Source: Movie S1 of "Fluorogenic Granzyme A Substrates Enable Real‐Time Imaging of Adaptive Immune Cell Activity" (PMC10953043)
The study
The authors design near-infrared probes that are meant to become fluorescent when cut by active granzyme A, a protease that cytotoxic immune cells use against cancer cells. They test them in solution, mouse tissue lysates and live cells.

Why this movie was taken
It applies the mouse granzyme A probe to a live co-culture. Mouse CD8+ T cells with OT-I receptors, which target the SIINFEKL antigen, are mixed with SIINFEKL-treated mouse EL4 cancer cells. T cells are counterstained with CellTracker Orange (red). Compound 10 (3 µM, magenta) reports granzyme A activity; probe H5 (2.5 µM, green) reports granzyme B activity. EL4 cells have no stated counterstain. The grey layer is probably transmitted light, but this is not stated. Single panel, time-lapse fluorescence microscopy, stated as 1 frame every 2 min; the file repeats many frames. A small clock is at bottom right, hard to read at the end. The scale bar at bottom left appears to read 5 µm.

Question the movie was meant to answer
When and where, if at all, do the granzyme A and granzyme B signals change in the co-culture, and how do the two compare in timing?

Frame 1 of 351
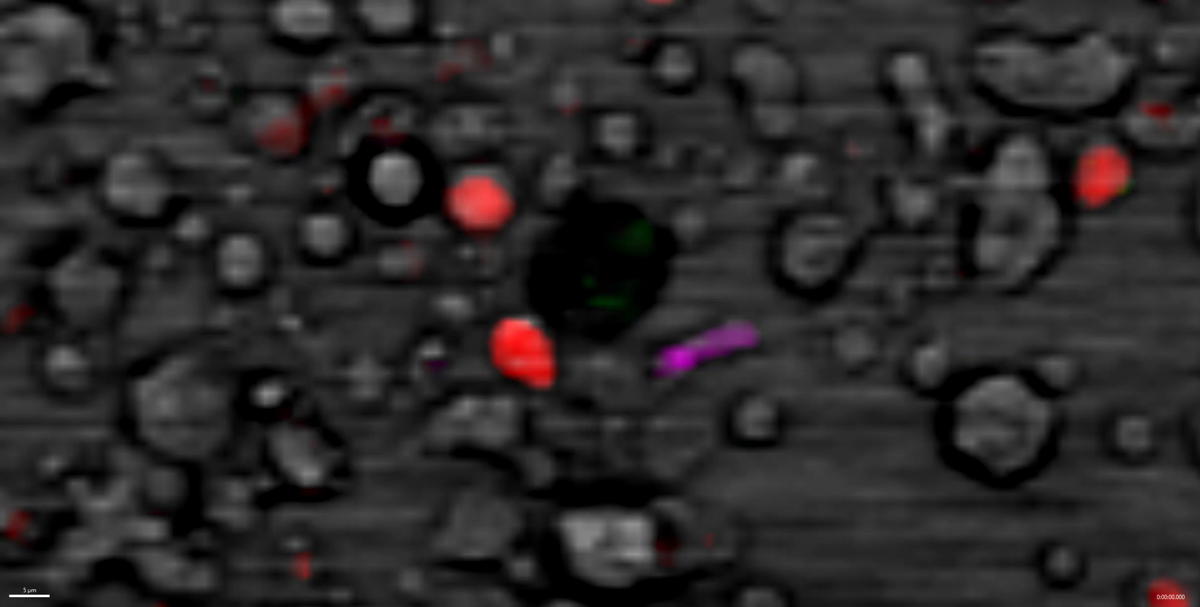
The co-culture pairs mouse CD8+ killers with tumour targets. OT-I T cells recognise SIINFEKL held on MHC class I (H-2Kb) of EL4 lymphoma cells. From other work, recognition makes a T cell stop, build a synapse and swing its lytic granules to the contact, releasing perforin and granzymes. Perforin lets the granzymes into the target, where granzyme B, an Asp-cutting protease, drives caspase-dependent apoptosis, while granzyme A, a tryptase, cuts other substrates, including gasdermin B in some human cells. Compound 10 and H5 should report the two activities separately, though the signal shows where the cut probe sits, not necessarily where it was cut.

At the start, a few compact T cells carry bright CellTracker, and one abuts a large, dark, rounded body, probably an EL4 target, although EL4 cells are unlabelled. That body holds only faint H5 patches and no clear compound 10 signal, so granzyme activity there is at most low; weak background could explain the patches. Strong compound 10 signal is confined to a nearby rod with no obvious cell outline, perhaps debris or precipitated probe, so it cannot yet be read as granzyme A activity. One frame cannot show whether the contact is a working synapse.

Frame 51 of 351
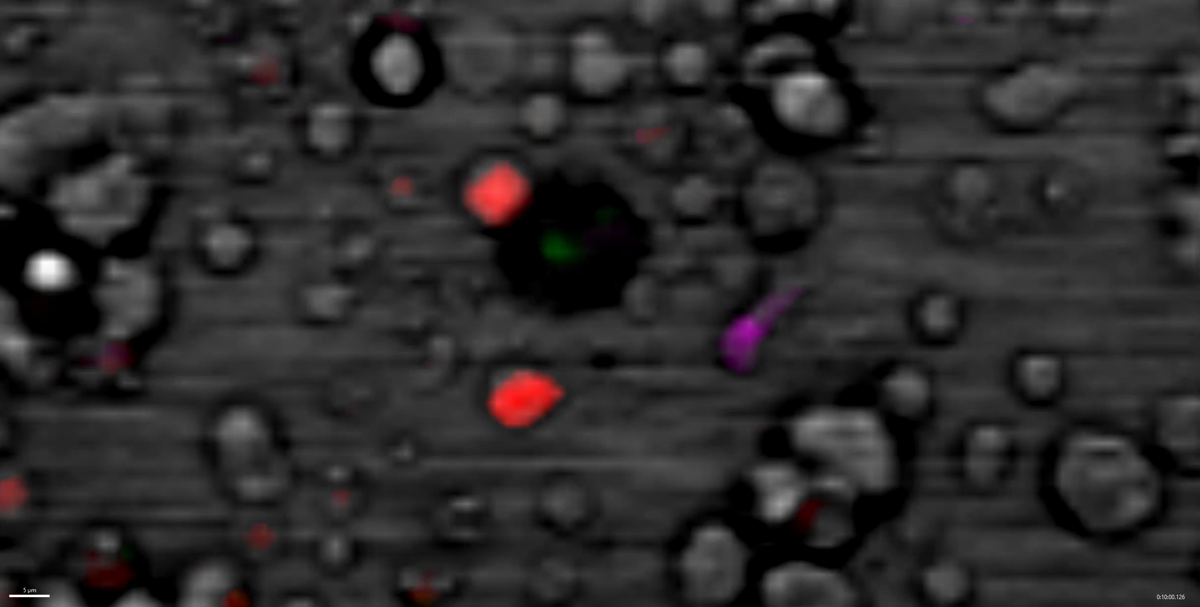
The first T cell let go of the probable EL4 target and another took its place. The T cell touching the target at the start was clear of it by the next new time point, about 2 min later, and stayed away, so that contact did not hold as a stable synapse during imaging. The second T cell and the target then closed the gap, touching by about 8 min and pressed together at 10 min by the movie's clock. This could be antigen-driven engagement, though chance contact between moving cells remains possible.

H5 signal in the target faded almost completely by 4 min, then returned as patches and a compact spot near the new contact. That would fit early granzyme B activity after delivery, but signal reappeared before clear contact and barely exceeds its earlier flicker. Compound 10 shows only faint, passing traces there, so neither granzyme yet leads. The bright rod turns, bends and thins, arguing against a rigid precipitate; it could be flexible debris or a cell fragment.

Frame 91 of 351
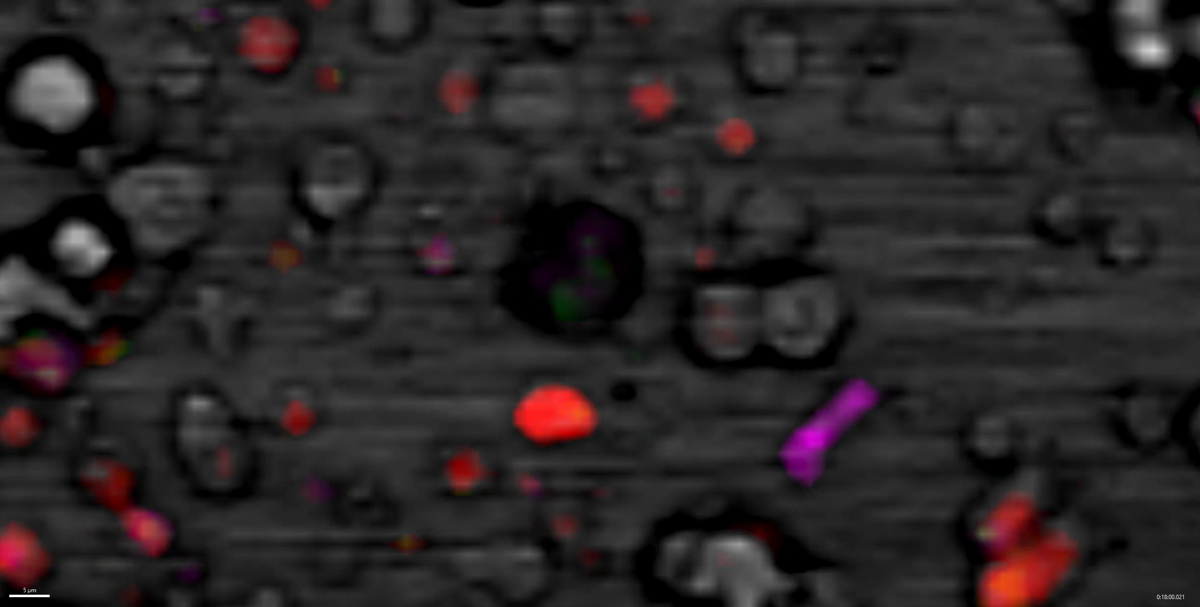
The second T cell stayed against the probable EL4 target until about 14 min, then was no longer visible there at 16 min. Its CellTracker signal dimmed in place first, so it may have left the focal plane rather than crawled away; either way, the visible contact lasted only about 6 min. From other work, a cytotoxic T cell can deliver a lethal hit in minutes, so this does not exclude killing.

The target remains rounded, about 18 µm across, with no visible blebbing. Its H5 spot vanished by 12 min, weakening my earlier reading of granzyme B delivery, and weak patches returned only at 18 min, away from the former contact. Compound 10 was present alone from 12 to 16 min and about doubled between 14 and 16 min, when it covered roughly a third of the cell centre. That is a first hint of granzyme A signal ahead of granzyme B, but it is still dim, and probe uptake or a focus change could do the same.

By 18 min, more CellTracker-positive bodies are visible, some overlapping H5 or compound 10. Settling cells or a focus shift could explain their appearance; the overlap could reflect granzymes within T cells.

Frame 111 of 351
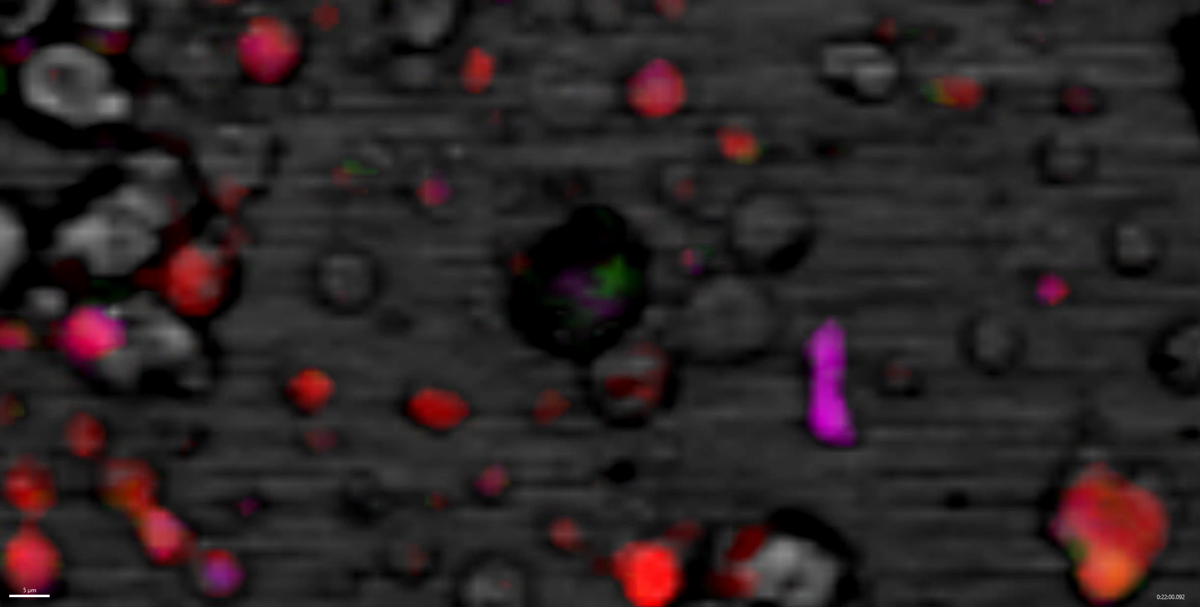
The probable EL4 target gains a new neighbour, and both probes look somewhat stronger inside it by 22 min. One of two rounded cells that lay beside it at 18 min, carrying only weak CellTracker, probably moved up against its flank by 20 min and was still there at 22 min. It could be a poorly loaded T cell, or an EL4 cell carrying transferred dye, so the contact may not be a killing synapse.

H5 in the target faded at 20 min, then returned as a compact patch brighter than at 18 min, with compound 10 patches beside it. The H5 patch lies away from the new contact, so it does not mark delivery there. One time point is not a sustained rise, and the target shows no blebbing.

Several CellTracker-positive bodies elsewhere now overlap compound 10 more strongly than at 18 min. That fits granzyme A stored in T-cell granules cutting the probe, though probe uptake or a focus change remains possible. Neither activity clearly leads.

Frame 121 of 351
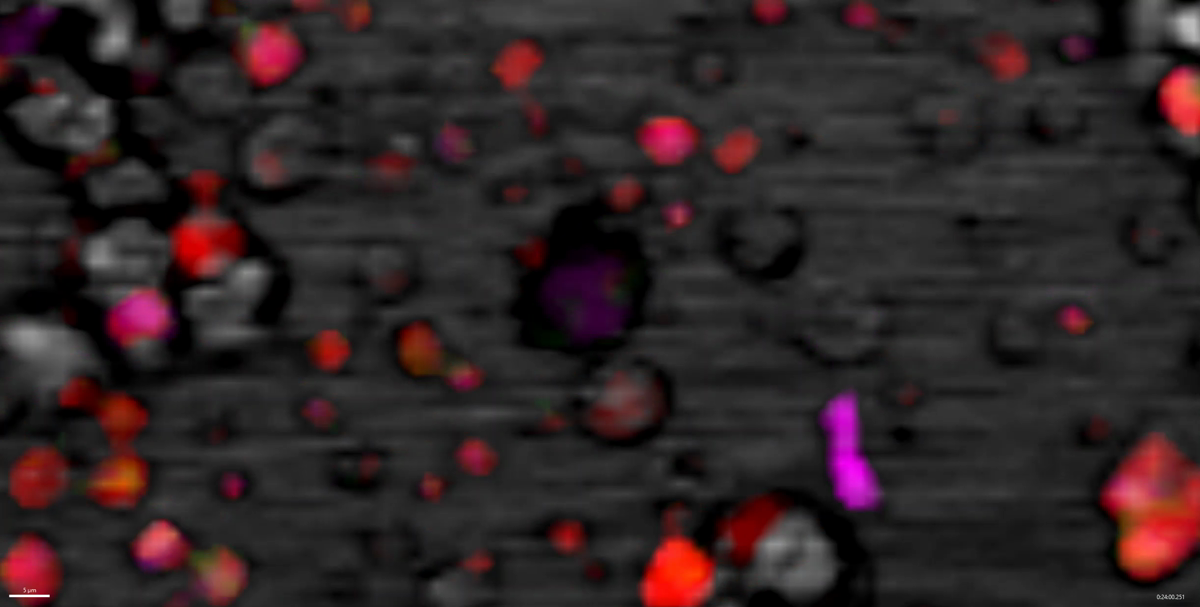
The probable EL4 target now holds compound 10 signal through much of its body, the broadest seen there so far. The separate patches of 22 min have become a more continuous, still dim area by 24 min, about twice as strong on average, while the compact H5 patch has almost gone. Signal spread like this would fit granzyme A cutting the probe in the target's cytosol, but probe leaking in through a damaged membrane, or a focus change, could look the same. It is a stronger hint of compound 10 leading than the weak one at 12 to 16 min, and needs to persist.

The H5 loss again argues against steady build-up of granzyme B product, which should not vanish in 2 min unless it leaks out or leaves focus.

A CellTracker-positive body only a few micrometres across, at the target's flank since 20 min, is now clearer. It may be part of a T cell or a fragment, so delivery there is only a guess. The weakly labelled neighbour has edged away, making a lasting synapse less likely. The target shows no clear blebbing.

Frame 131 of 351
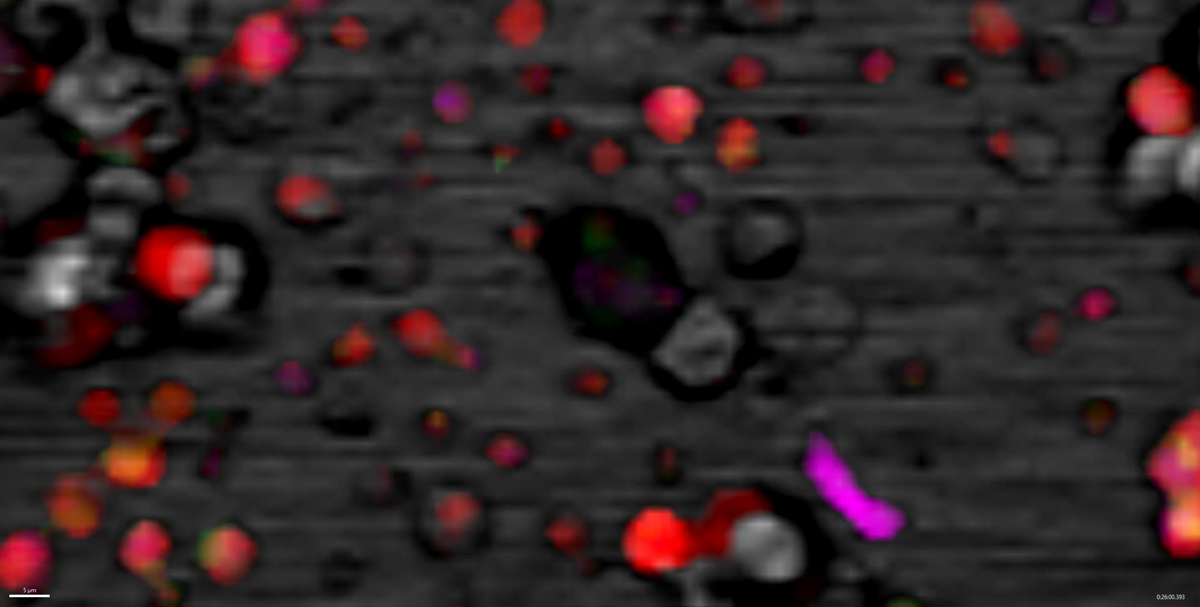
The hint that compound 10 was leading did not last. By 26 min, the broad signal in the probable EL4 target has broken into dim patches, while weak H5 patches have returned, mostly in a different part of the cell. Product from steady granzyme A cleavage should build up if retained, so last interval's reading of cytosolic activity is weakened; probe leaving the cell, or the target turning or shifting in focus, could explain the reversal.

The target has become more oval and now abuts a rounded cell with no clear CellTracker. This may be the earlier weakly labelled neighbour with its dye out of focus, or another EL4 cell, so nothing marks it as a killer. The small CellTracker-positive body sits at the opposite edge. The target's outline is still smooth, without blebbing.

Elsewhere, a bright T cell has closed on a dimly CellTracker-positive body beside an unlabelled cell, possibly a new encounter, but neither probe lights up clearly there.

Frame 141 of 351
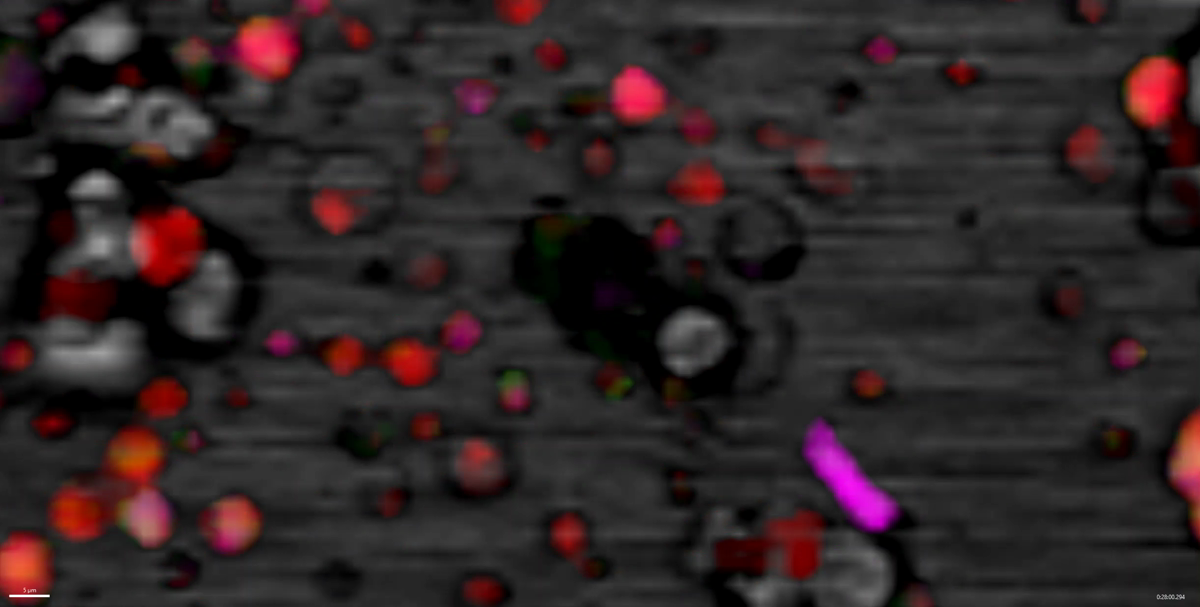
The probable EL4 target loses its smooth outline by 28 min, but neither granzyme signal rises with the change. Its edge is now uneven and lobed. Early apoptotic blebbing could do this, as could a live cell crawling or a focus shift, and no discrete blebs stand out. The unlabelled neighbour has rounded up and sits deeper against the target, so part of the new shape may be the two cells overlapping.

Compound 10 in the target has shrunk to one dim central patch, and H5 remains only weakly, mainly at the end away from the neighbour. There it meets faint CellTracker, perhaps the small flank body now lying over the target, so this H5 may belong to T-cell material. Losing both signals together fits a focus change or probe loss better than continuing cleavage with retained product.

The bright T cell is no longer visible beside its dim partner and the unlabelled cell, so that possible encounter was brief or left focus. Another T cell stays against unlabelled cells in a shifting cluster, without clear probe signal in them.

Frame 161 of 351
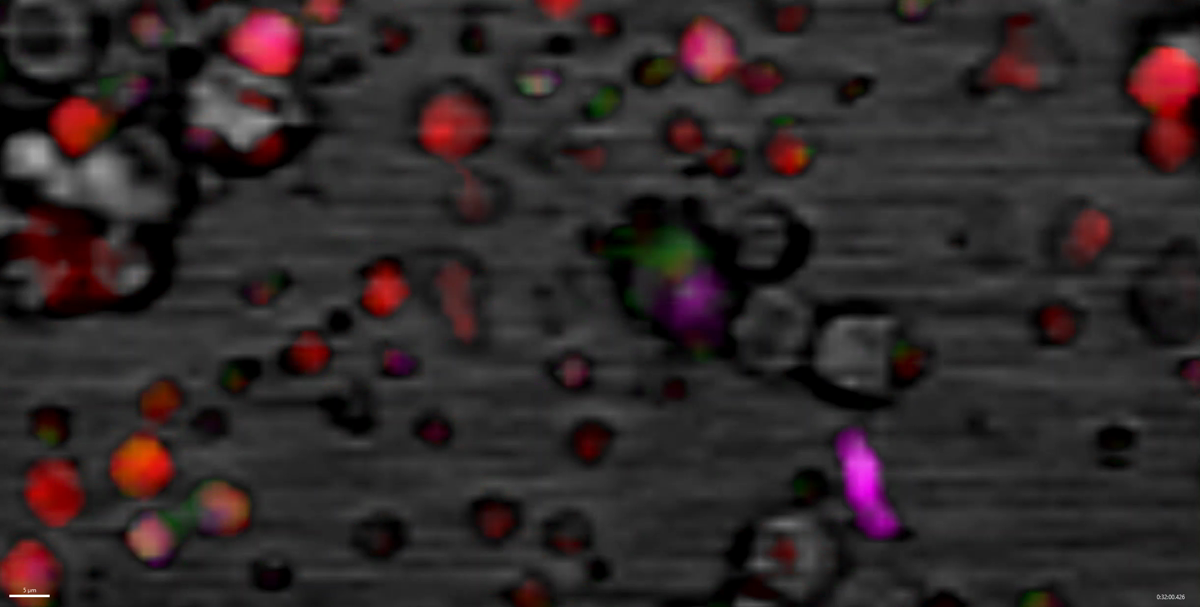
Both granzyme signals step up sharply in the probable EL4 target. From their low at 28 min they reach, by 30 min, about three times their 26-min level, and they hold at 32 min, the strongest paired signal so far. This fits both granzymes acting in the target, with no visible order at 2-min sampling, though compound 10 had been the broader signal at 24 min. At 30 min much of the interior looks pale, most simply where the two probes overlap and their colours blend; by 32 min they sit more in two adjoining zones. The zones could mean different compartments, but cell movement between channel exposures could also offset them. The small bodies around the target are also starting to turn from bright to dark in the grey layer, so a focus shift may add to the step.

No bright T cell touches the target during this rise. Faint CellTracker signal overlies its edge, where a small labelled body had lain in earlier frames, so delivery by a T cell or fragment out of the plane is possible. The target has small dark bodies at one edge by 32 min; these could be blebs or neighbouring particles, so death is not established.

In the T-cell cluster, a bright T cell stays wedged between unlabelled cells through 30 min, then the group rearranges. Those partners still show no clear probe signal, so contact alone has not produced detectable granzyme activity there.

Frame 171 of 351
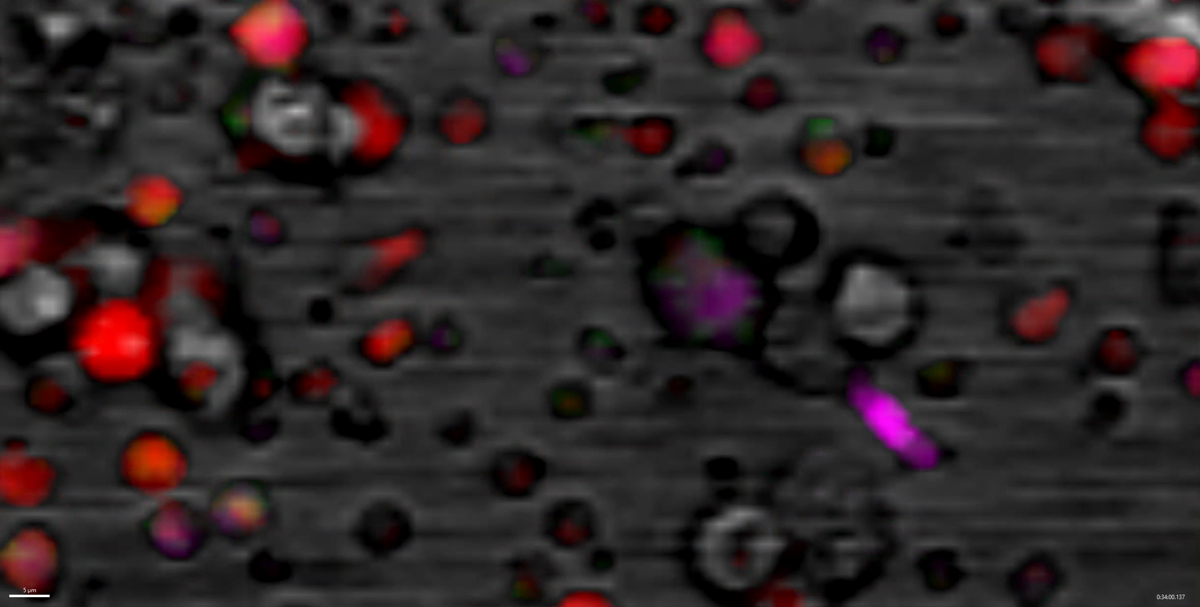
Compound 10 reaches its highest average level so far in the probable EL4 target, and both granzyme signals probably remain. By 34 min compound 10 covers most of the cell and is about a third stronger on average than at 32 min. H5 seen alone has shrunk to specks, mostly near the rim, but much of the centre is pale, most simply because H5 overlaps compound 10 there and the blend hides it; on that reading H5 has fallen only modestly. Some transmitted light through the cell could also lighten the centre. This fits granzyme A product building up and spreading beside retained granzyme B product. The loss of the two separate zones weakens my idea of lasting, distinct compartments; the cell may simply have turned.

The target is rounder and smooth-edged. The small dark bodies now lie mostly clear of it, so they were more likely neighbouring particles than blebs, though shed fragments remain possible.

In the cluster, a bright T cell sits among unlabelled cells again. Another T cell abuts a separate unlabelled cell, whose only H5 patch lies on the opposite side, so it does not mark delivery at that contact.

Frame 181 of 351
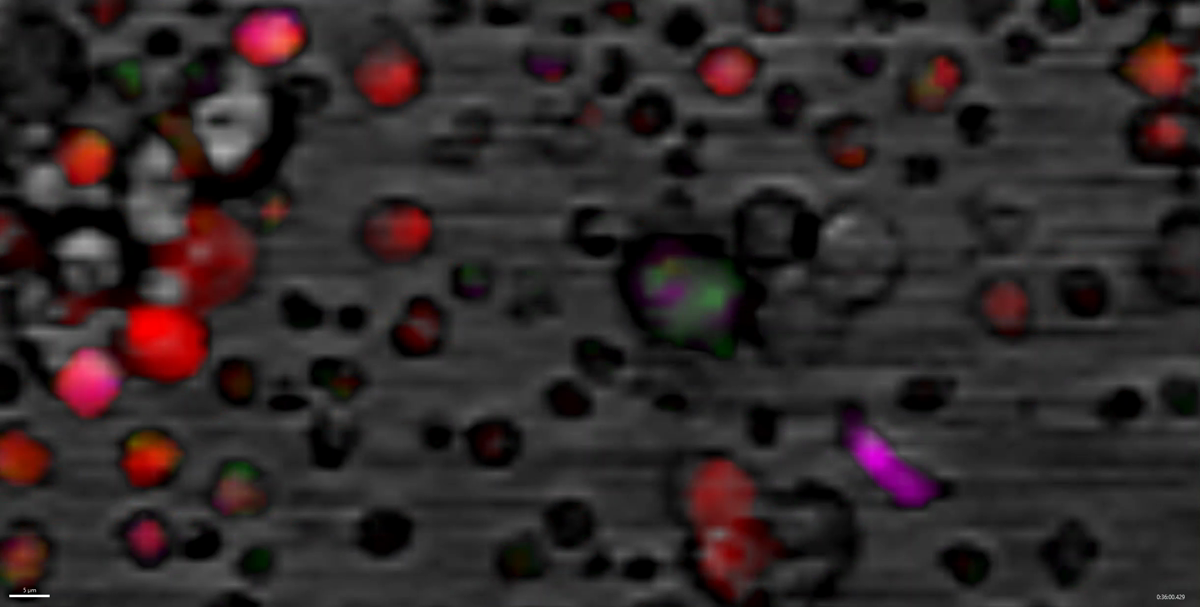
H5 rises in the probable EL4 target while compound 10 mostly stays, so the two granzyme signals now overlap at similar levels. By 36 min H5 has strengthened markedly through much of the cell. Compound 10 stands out alone only in patches, but the pale interior suggests it persists beneath H5 and has dropped only modestly. Cleavage is irreversible, so retained products should accumulate, and this looks more like H5 product adding to compound 10 product than the two trading places. It does not show granzyme A switching off. The small bodies around the target keep turning from bright to dark, and the nearby unlabelled cell loses contrast, so a focus shift may still contribute.

The target's edge is more angular, with a small point, but no clear blebs, and no bright T cell touches it.

In the cluster, a bright T cell now presses against a larger, dimly CellTracker-positive cell, and a T cell overlapping compound 10 lies beside it. Elsewhere, two CellTracker-positive bodies now overlie or abut a pair of unlabelled cells, perhaps new encounters. The unlabelled partners in both places show no clear probe signal.

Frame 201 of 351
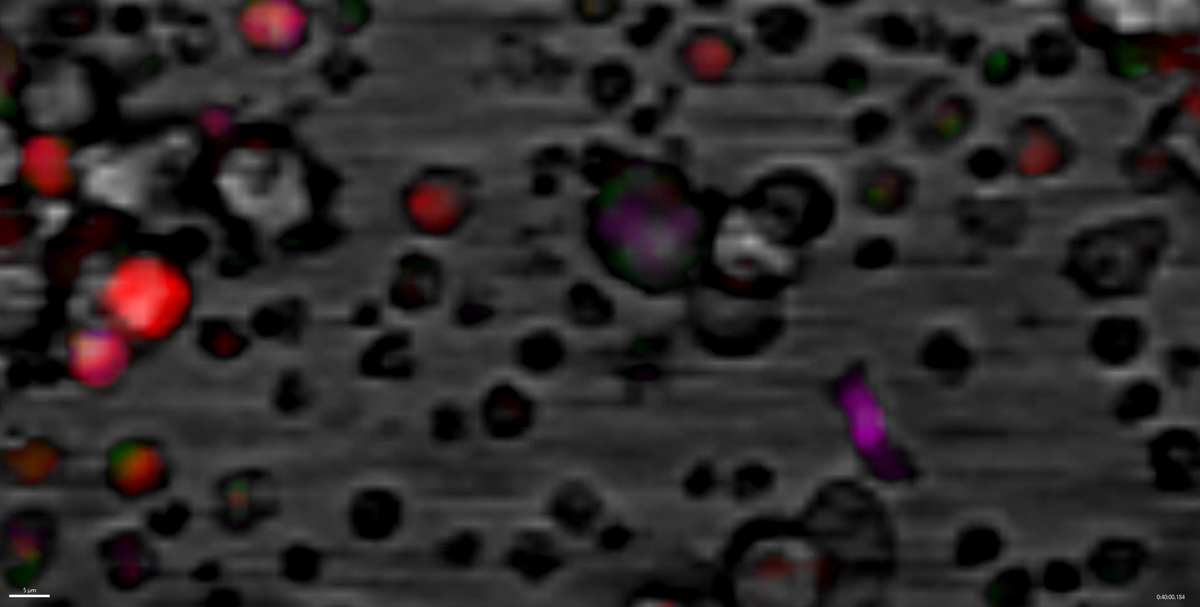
The probable EL4 target keeps both granzyme signals for two more time points, with compound 10 the stronger. By 38 min compound 10 fills most of the cell body while H5, down from 36 min, stands out as a cap on one side. By 40 min compound 10 still occupies the centre, slightly dimmer, and H5 alone is a weak, broken rim, although its overall level is unchanged and its overlap with compound 10 probably keeps the centre pale. This fits products of both granzymes retained in the cell, with the H5 cap perhaps nearer the edge. The slight dimming is not the build-up expected from continuing cleavage; cell turning or a change in its depth could explain it.

No bright T cell touches the target, so the H5 cap does not mark visible delivery. The target is rounder without clear blebs, and unlabelled cells have gathered against it.

In the cluster, the bright T cell and its compound 10-positive neighbour stay together, but their large dim partner is no longer visible. Of the two CellTracker-positive bodies beside the unlabelled pair, only small patches inside a rounded outline remain, so that possible encounter is uncertain.

